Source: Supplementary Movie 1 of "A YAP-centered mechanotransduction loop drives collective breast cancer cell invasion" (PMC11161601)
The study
The authors grow organoids from mammary tumours of MMTV-PyMT mice in 3D gels of basement membrane extract or Collagen I, and ask how the matrix and the mechanosensitive regulator Yap affect the behaviour of the tumour cells, especially basal-like cells, which express keratin 14 (K14).

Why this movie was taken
It follows living organoid cells in 3D Collagen I, with K14 tagged at its own gene with GFP. No inhibitor or knockdown is mentioned. Confocal time lapse, one panel. The colours are not explained: yellow is probably K14-GFP, cyan labels nuclei (marker not stated), and magenta is probably Collagen I seen by reflection. The printed clock runs from 0 h to 24 h over 100 frames, about 15 min apart if evenly spaced. Scale bar 25 µm. The caption gives a field of 465.58 x 232.79 µm, but this file is square, about 235 µm wide by its scale bar.

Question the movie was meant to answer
What do K14-positive and K14-negative cells do in Collagen I over a day, and does the collagen around them change?

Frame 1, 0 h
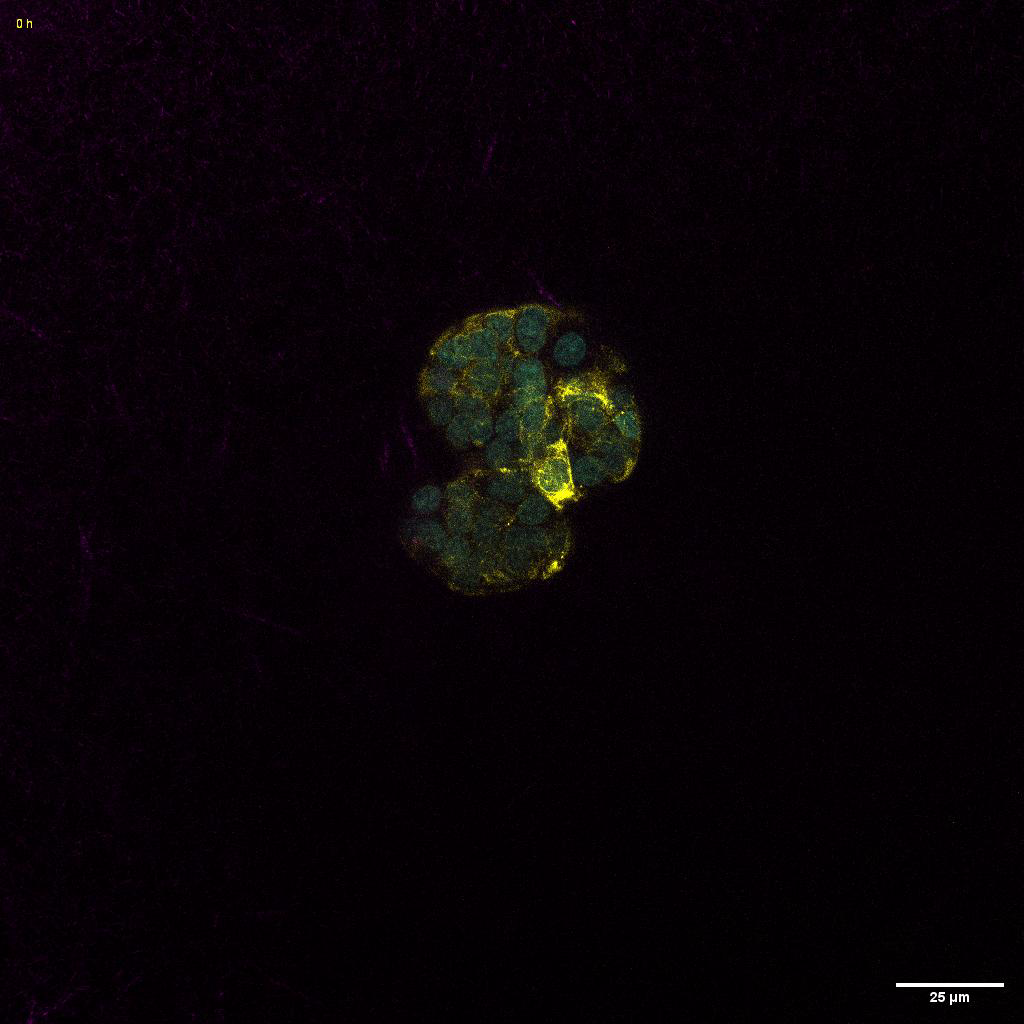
This tumour organoid is a mixed epithelial community: a few basal-like cells strongly express keratin 14, an intermediate-filament protein that toughens the cytoplasm, among many K14-low, probably luminal-like neighbours. In the normal mammary gland, K14-positive basal cells lie between the luminal cells and the basement membrane. Here the tumour cells face fibrillar Collagen I instead, which they can grip through integrins, pull with actomyosin and cut with proteases. In other mammary tumour organoids, K14-positive cells often lead collective invasion into collagen. The movie can test whether they do so here, whether K14 levels shift within cells, and whether the fibres are rearranged.

At the start the cells are cohesive and not invading. They form a compact, lobed cluster about 55 by 65 µm, with closely packed nuclei and smooth outer edges free of obvious protrusions. K14 is strongest in an angular cell at the cleft between lobes, where it surrounds the nucleus, and in an arc within the neighbouring lobe and short patches along the margin. The weaker signal elsewhere could be low K14 or background. Only sparse collagen fibres show, with no clear alignment toward the organoid; reflection misses many fibres, so dark areas need not lack matrix.

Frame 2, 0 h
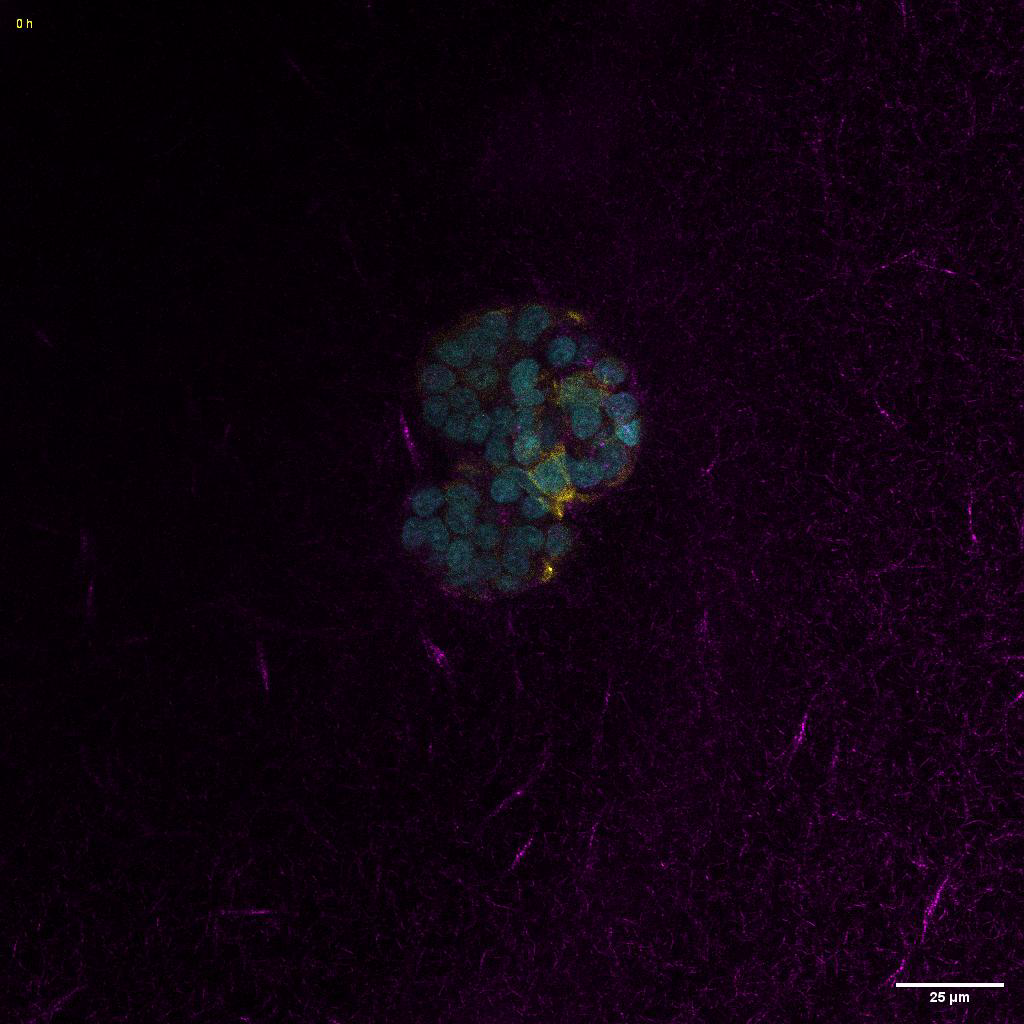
The organoid has barely changed. Its cells still form the same cohesive, lobed cluster, most nuclei keep their neighbours, and no cell has pushed into the gel. The K14-high cell still sits in the cleft between lobes, its pointed side facing the matrix, which makes it one to watch for early protrusion.

K14 signal falls by about half across the organoid while nuclei brighten and collagen appears far from any cell. That combination within the first hour points to a change in focus or detection, not to keratin loss or new matrix, since keratin filament protein usually turns over over many hours.

The clearer view shows the cells embedded in a fine, mostly randomly oriented mesh with scattered thicker bundles. A bundle beside the cleft opposite the K14-high cell was already there. The collagen signal is still weak, so fine fibres next to the cells cannot be judged, and strong traction on the matrix is neither shown nor excluded. With detection still changing, this frame is a poor baseline for later remodelling.

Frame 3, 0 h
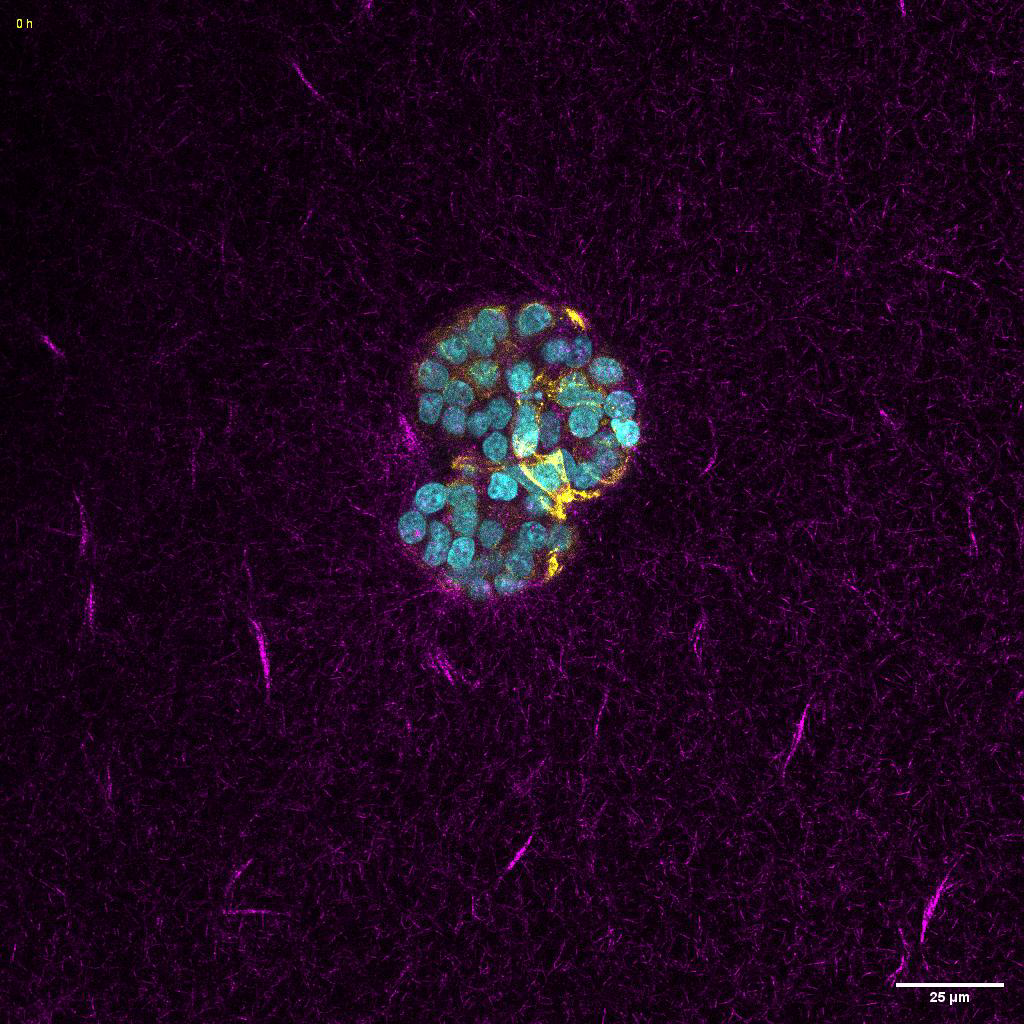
The tumour cells are still holding together as a lobed epithelial cluster, with no invading strand. K14, nuclei and collagen all brighten at once, even in gel far from the cells, so this is a clearer optical view and not new K14 synthesis or matrix deposition. It also supports reading the earlier K14 dip as optical.

In this view, the basal-like cell in the cleft concentrates K14 along its edges and at its pointed, matrix-facing end, where short K14-rich processes reach along the adjoining margins. Flattened K14-positive patches elsewhere on the surface are probably slices through other basal-like cells. Most neighbours remain K14-low.

The matrix near the organoid already has some radial order: fine fibres fan outward, clearest from the outer edge of the lobe below the cleft, while fibres far away show almost none. Actomyosin pulling through integrins could align them this way, and it may have begun before imaging. The tracks meet a largely K14-low margin, so any pulling there need not come from K14-high cells.

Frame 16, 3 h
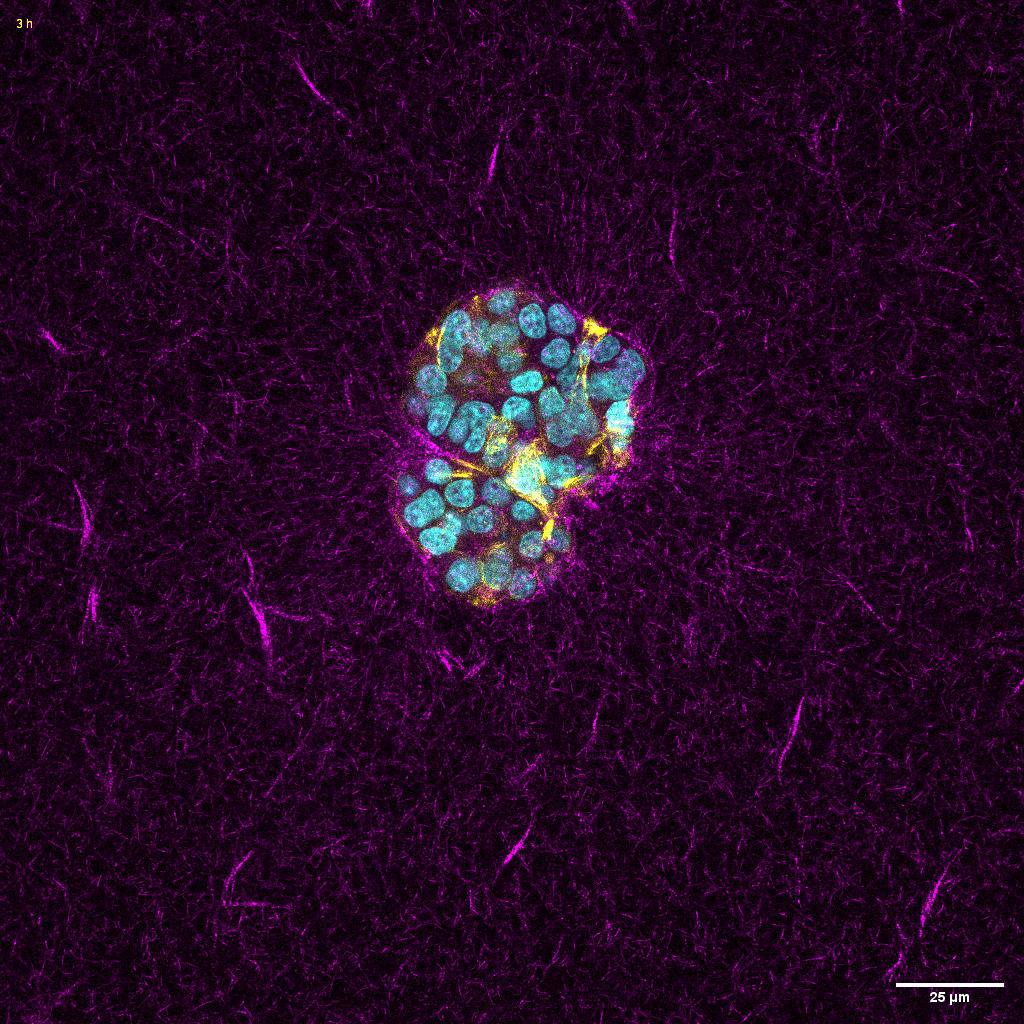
The tumour cells are now pulling on the collagen while staying together. Over about three hours, fibres near the organoid have turned into radial tracks, clearest beyond the upper lobe and beside both clefts, and collagen signal has built up against the margin. Distant bundles hold nearly still, so this is local remodelling, probably driven by actomyosin through integrins. The organoid has not shrunk, and pushing alone would tend to lay fibres along its surface. The tracks fan out from K14-low margins too, which suggests that traction is shared.

Inside, nuclei change neighbours, so cells are moving within the cluster, although some may be entering or leaving the optical plane. The K14-high cell becomes more star-shaped and extends K14-rich processes between the lobes toward the opposite cleft, where collagen now lines the narrowing gap. It has not led an invading strand. At the upper lobe's margin, a flat K14 patch becomes angular; new patches elsewhere could be basal-like cells coming into view or K14 being switched on.

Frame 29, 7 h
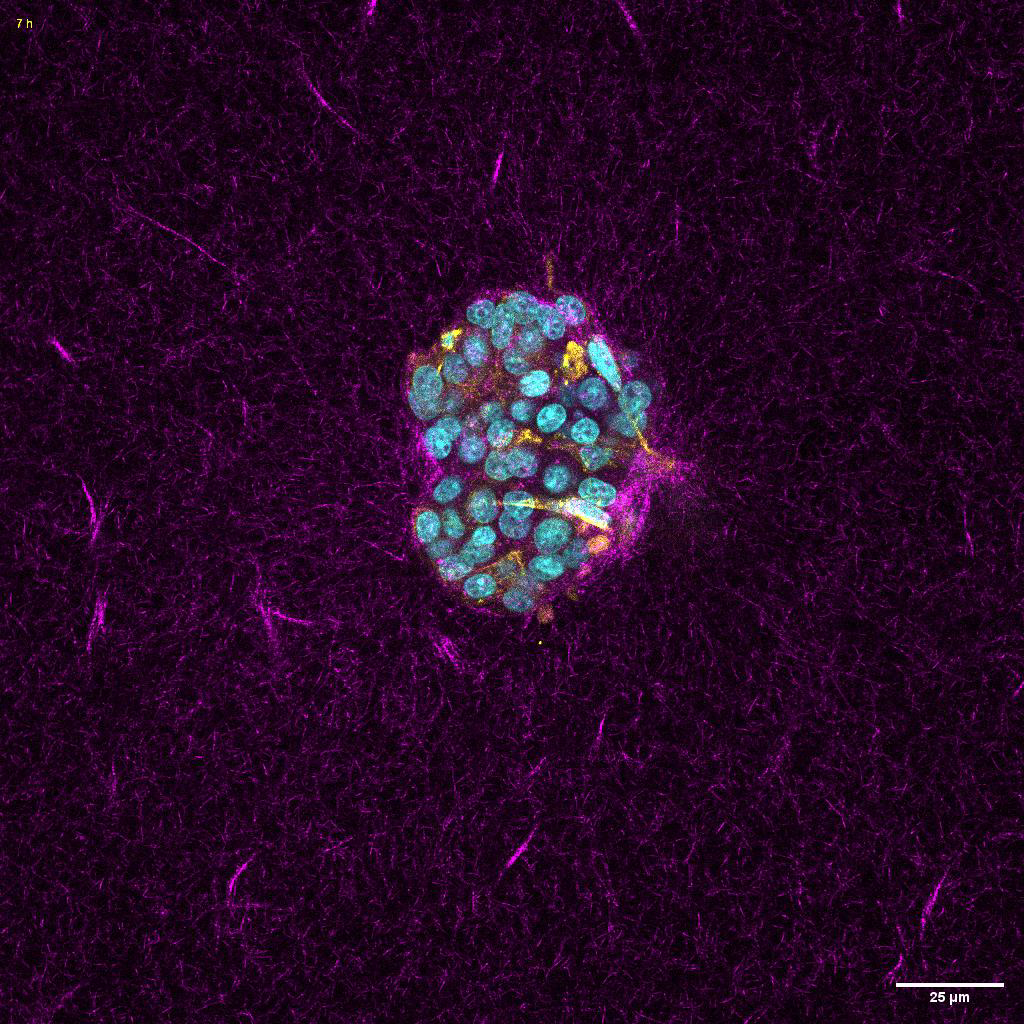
The organoid is rounding up into one mass while K14-positive processes begin to probe the gel. Its two lobes fuse as the inner cleft closes and the collagen wedged there withdraws, probably because cell-cell adhesion and cortical tension favour a compact shape. Nuclei keep changing neighbours, so the cells remain motile inside.

The K14-high cell leaves its star shape and becomes a spindle, its nucleus near the matrix-facing end and a long K14-rich tail reaching inward, as in a polarised cell. Yet the first clear protrusions come from elsewhere: a process running along the margin into the outer notch, visible midway and longer now, and a later thin one at the upper lobe. Neither carries a nucleus outward, so this is probing, not yet strand invasion.

Collagen becomes dense around the notch process. Bundles on the opposite side and above shift about 1 to 1.5 µm toward the organoid once drift is removed, so the gel continues to be drawn in. Next to the margin the fibres become less radial as the organoid rounds, so pulling and reshaping now act together. Small rounded bodies at the lower margin could be blebs or dying-cell fragments.

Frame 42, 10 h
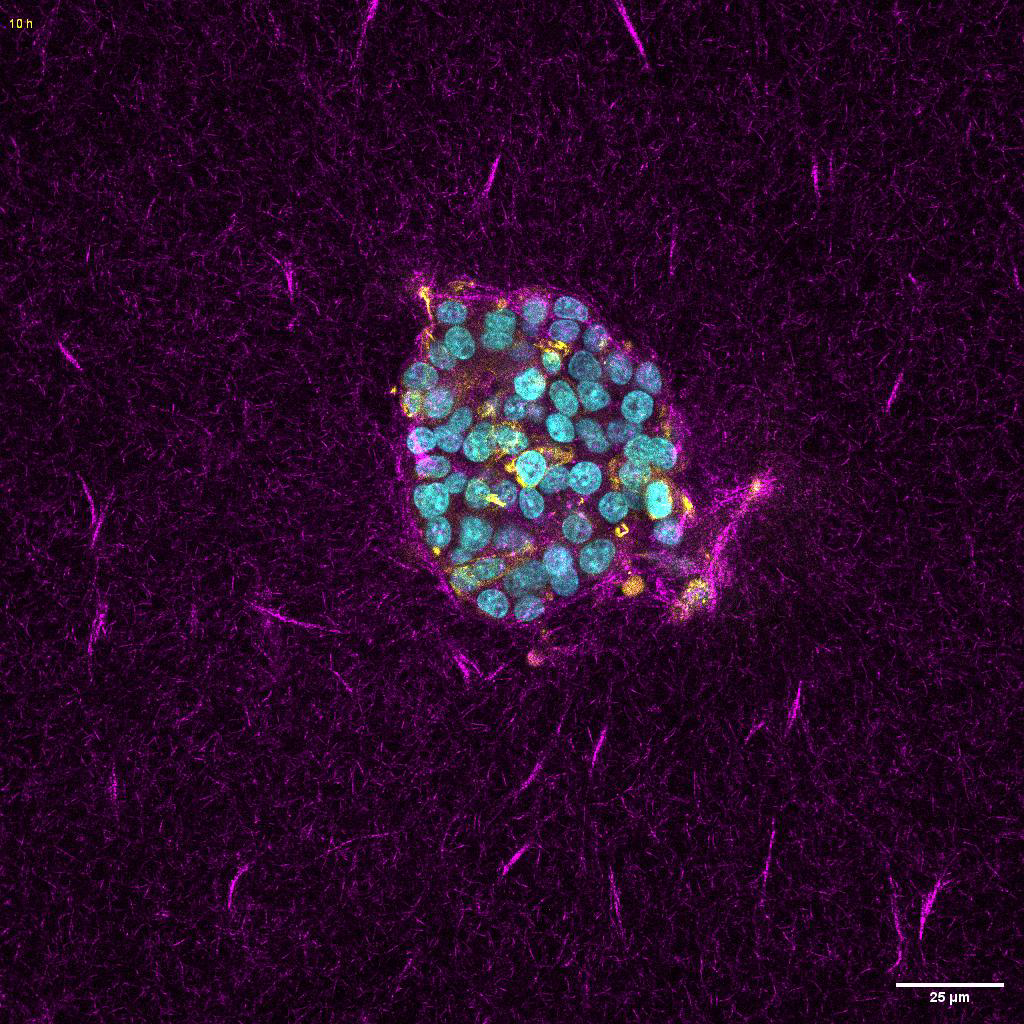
The basal-like cell from the cleft moves its body to the organoid's edge, the first real hint of K14-led invasion. Over the first half of the interval it stretches into a long spindle and pushes a K14-rich front into the dense collagen at the notch. Its nucleus shifts roughly 10 µm outward in about an hour, probably pulled by adhesion at the front and actomyosin contraction behind, then leaves the plane while K14 fragments remain where its tail lay.

A second, brighter nucleus rises beside it before it vanishes. This one, with little K14 around it in this slice, moves on to the margin and fades outside it, so K14-high cells may not be alone in pressing outward. A K14-positive body with its own faint nucleus then appears in the gel just beyond; it could be the basal-like cell back in focus or another cell.

The neighbour that first probed the notch loses its visible process early, so leadership may have passed between cells. Collagen there now forms a strand reaching nearly 20 µm from the organoid, consistent with bundling by traction. At the opposite upper corner, a K14-positive process points outward, with collagen concentrated at its tip. K14-low cells remain packed together.

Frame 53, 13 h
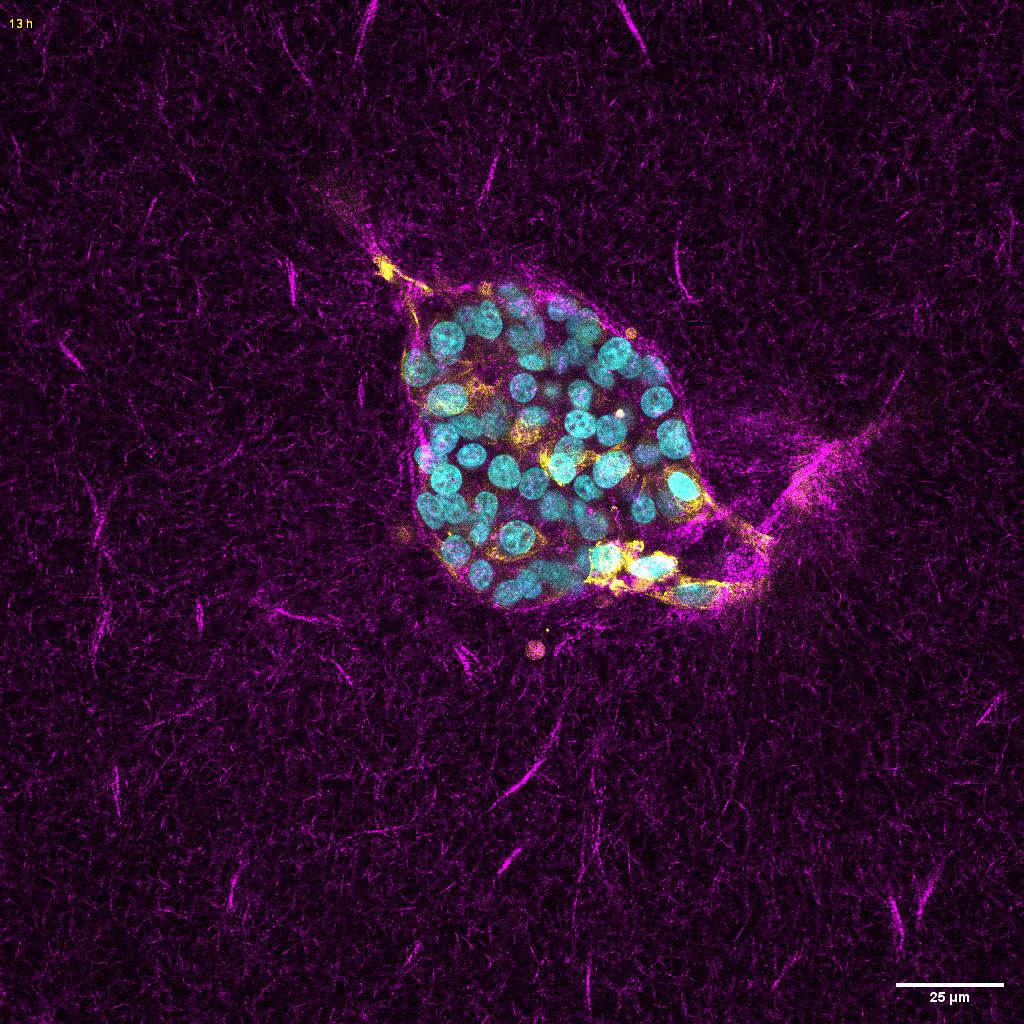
The tumour cells now invade as a strand, led at its visible end by K14-high basal-like cells. By 13 h three K14-rich cells lie end to end, from inside the organoid to the dense collagen at the notch, and their elongated nuclei make this more than probing. The outermost sits where I saw the uncertain K14-positive body at 10 h, so that body was probably this cell. The strand comes into view late, over about an hour. Its K14 brightens too quickly for new synthesis alone, so cells probably entered the focal plane; one may also have divided.

A second K14-positive cell moves its nucleus a few micrometres outward and sends a roughly 18 µm process into the same collagen, which thickens and lengthens into a cable. At the opposite corner, another K14-rich process advances steadily by about 11 µm, with fibres converging ahead of it. Invasion and traction thus concentrate at two sites, probably because aligned, stiffened collagen gives better grip, while most K14-low cells stay packed behind.

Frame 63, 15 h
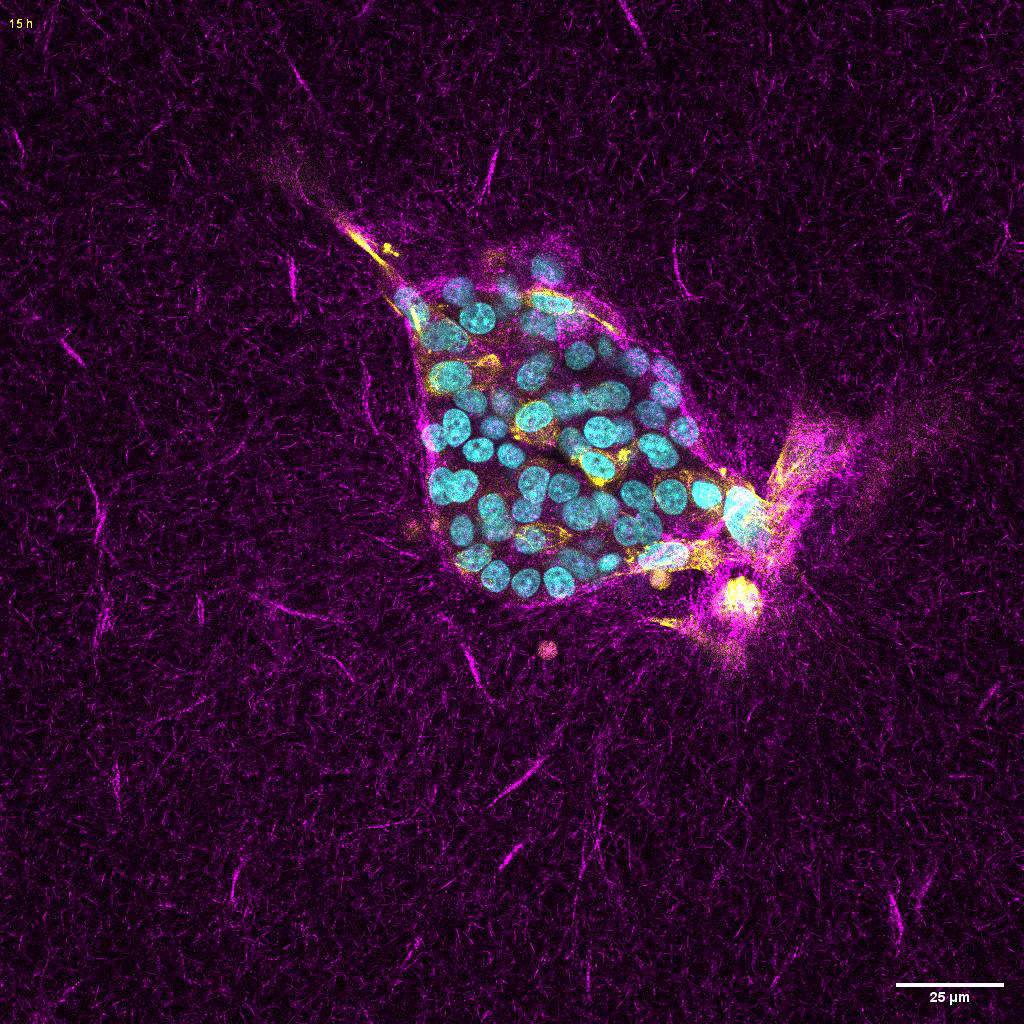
The notch strand is becoming a broader, multicellular invasion front, with K14-high cells carrying their nuclei into the gel. The strand's middle cell leaves the organoid edge, fast at first, and moves roughly 20 µm before ending as a compact, rounded body in dense collagen. Its rounding could mean weaker grip, preparation for division, or a cell turning out of the plane. The former outermost cell loses its visible nucleus early, so it may now invade above or below this slice.

Beside them, a cell with an unusually large nucleus appears abruptly, probably from another plane, then moves outward as a fan of K14 spreads along the collagen. Collagen packs around both bodies, consistent with continued traction.

At the opposite corner, the K14-rich process advances about another 12 µm, and nuclei now crowd into its tapered base: probing there is turning into strand formation. A flattened K14-positive cell also appears on the upper margin, more likely coming into focus than newly switching on keratin. Most K14-low cells remain packed behind.

